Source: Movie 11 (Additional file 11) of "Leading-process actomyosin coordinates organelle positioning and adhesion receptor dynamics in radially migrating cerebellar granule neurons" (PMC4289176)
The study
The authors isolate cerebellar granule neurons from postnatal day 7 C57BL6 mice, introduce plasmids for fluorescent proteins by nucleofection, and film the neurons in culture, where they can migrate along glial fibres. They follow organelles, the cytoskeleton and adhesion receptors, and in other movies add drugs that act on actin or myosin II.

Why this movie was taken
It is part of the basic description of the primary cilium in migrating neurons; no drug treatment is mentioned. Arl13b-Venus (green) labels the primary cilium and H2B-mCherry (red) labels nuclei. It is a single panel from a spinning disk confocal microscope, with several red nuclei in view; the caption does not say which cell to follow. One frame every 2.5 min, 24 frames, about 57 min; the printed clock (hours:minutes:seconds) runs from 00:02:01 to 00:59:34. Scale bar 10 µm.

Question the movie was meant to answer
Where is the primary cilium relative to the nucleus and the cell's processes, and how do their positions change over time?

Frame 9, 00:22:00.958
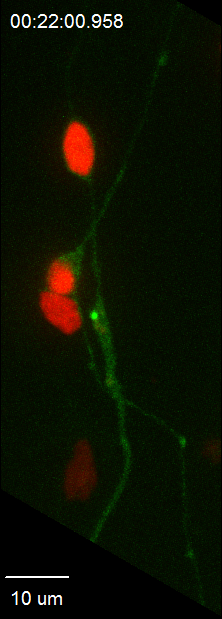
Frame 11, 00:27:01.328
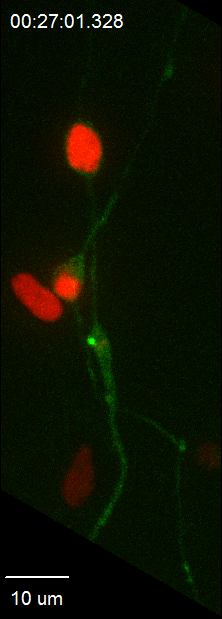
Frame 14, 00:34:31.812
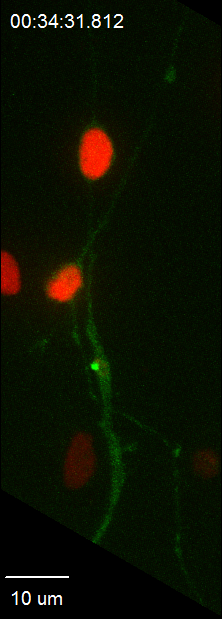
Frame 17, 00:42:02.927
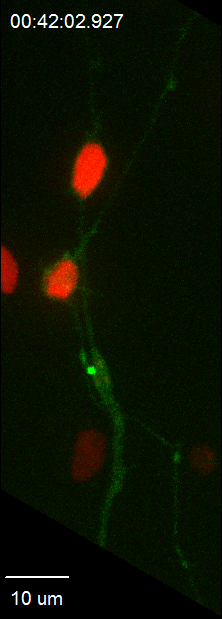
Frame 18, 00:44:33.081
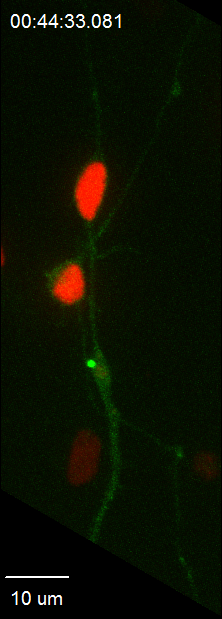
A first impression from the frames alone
The cilium and a bolus of cytoplasm separate very far from the nucleus, up to about 29 µm, and still reunite. Seen: the swelling leaves a narrow strand behind it, travels as a compact unit with the cilium, and remains far ahead while the nucleus stalls; the nucleus later follows the strand to it. Established: in these neurons the centrosome is usually described as preceding the nucleus in the proximal leading process, with microtubules linking them. Inference: either continuous microtubules can span this long gap, or the link is lost and rebuilt, or local actomyosin rather than centrosomal pulling starts the stroke. Ownership is strongly supported but inferred.

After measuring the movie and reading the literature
Cilium runs 30 µm ahead, then nucleus follows
In one migrating cerebellar neuron the primary cilium and a pocket of cytoplasm travel about 30 µm ahead of a nearly stationary nucleus, joined to it by a traceable thin strand, before the nucleus slides up to rejoin them; one isolated neuron in the same paper does the same with its Golgi, and the paper already plots that.

What could not be tested comes first: no marker in this movie proves that cilium and upper nucleus share one cell, and none reports microtubules or force.

A migrating neuron moves in two strokes: its centrosome, with cilium and Golgi, enters a swelling in the leading process; then the nucleus follows. The first reader noticed that here the two strokes are stretched far apart. That is correct for this one cell.

The nuclear edge and the cilium are 12 µm apart at the start. The gap widens to 29.6 µm at 37 minutes (33.6 µm from nuclear centre) and collapses to a few micrometres by 52-57 minutes (independent tip measurement 29.9 µm). In frames 6-16 the cilium advances at 0.59 µm/min while the nucleus moves at 0.06; the nucleus then surges at up to 2.5 µm/min. The gap is measured within frames, so drift cannot create it. A strand can be traced in 10 of 10 frames (9-18) above an empty-background control, but in frames 13-14 its weakest stretch is barely above noise. The swelling is elongated at first, compact only later.

Ownership is inferred, at about 90%. A second neuron touches the swelling where processes cross, and no cilium of its own is detected. Yet that soma stays in place with its own two processes, while the upper nucleus travels along the strand and ends at the cilium.

In movie 3 one isolated neuron sends its Golgi about 28 µm beyond the soma edge along a continuous process, and the soma then catches up. In 4 of 4 other cilium movies (12, 13, 16, 17) the cilium stays close to the soma by eye. So 2 of 6 movies show a large lead; for the cilium, 1 of 5.

The source paper contains this. Figure 4A is this movie and shows gap and reunion; Figure 1F plots a Golgi lead of roughly 30 µm. The passages read give the order of events, no distance. In cortical interneurons, average leads are near 10-13 µm. What remains is one number in one cell.

The proposed mechanisms (long microtubule link, broken and rebuilt link, local actomyosin) are untested; Figure S4 already raises related options. As nucleus or soma surges, the cilium retreats about 6 µm and the Golgi about 5 µm, but both also step back without a surge, so coupling is only a suggestion.

Verdict: sound observation, largely shown by the authors; low novelty.

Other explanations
1. The cilium and swelling belong to the middle cell and the upper nucleus merely passes it. For: in frames 1-4 that cell's apex touches the swelling at the crossing; no separate cilium found for it. Against: its soma stays put while the swelling moves on; its own two processes are visible; the upper nucleus ends at the cilium; movie 3 shows the sequence in a lone cell. About 9%.
2. Drift, rotation or projection artefact. For: landmarks drift 0.1-0.3 µm/min. Against: the gap is measured within frames and changes by more than 25 µm. About 1%.
3. Loss of the link and later rebuilding. For: strand at frames 13-14 is barely above background. Against: strand traceable in 10 of 10 frames and clear again by frame 15. Cytoplasmic break about 5%; a break in microtubules inside is untested.
4. Mechanism, given one cell: coupling through the strand is only suggested by the backward movement of the cilium (and of the Golgi in movie 3, y 460 to 426 px) as the nucleus or soma advances. Local rearward flow would look the same. Against coupling: the organelles also step back while the soma does not surge (cilium 263 to 254 px, frames 3-4; Golgi 424 to 412 px, frames 26-27). Undecided.

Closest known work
PMC4289176 (source, opened) is the nearest: same movie and, for the Golgi, a lead of the same size plotted. Left over: only the number for the cilium, about 30 µm in one cell.
PMC4522564 (opened in passages): MGE interneurons, centrosome can migrate far from the resting nucleus with Golgi, with a rostral swelling separated by constricted regions; the longest nuclear-centrosomal distances have mean 9.9 µm. Same choreography, other cell type, shorter average.
PMC7642122 (opened in passages): cortical interneurons, mean soma-swelling distance 13.13 µm and mean maximal centrosome lead 9.93 µm. Same event, shorter average.
PMC9658458 (opened in passages): review; cites similar cilium dynamics in cerebellar granule neurons, evidently the source paper although the reference number is off by one.
PMC11310688 (opened in passages): granule cells, dynein and kinesin-1 via Nesprin-2 move the nucleus; cites Umeshima 2007 on nuclear movement independent of centrosome positioning (PMC2000450, could not be opened; title only).
PMC5331215 (opened in passages): drebrin steers centrosome and soma in granule neurons; no comparable distance found in passages read.

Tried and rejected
Drift as the cause (gap is within-frame). Strand as a tracing artefact: the first tracing took a detour in frame 10, dipped to -3.8 in frame 11 and used side-background that fell on neighbouring neurites, so it was repeated with fixed background and an empty-area control. Second cilium on the middle cell: none comparable (DoG peak 100-111 for the cilium; next best 19-47, often the neurite bead), which leaves ownership less than certain. Searches for published granule-neuron distances of this size gave none beyond the source paper; the 2007 granule-cell paper could not be opened, so absence is not shown. Not run: quantified gaps in movies 12, 13, 16 and 17 (judged by eye only).

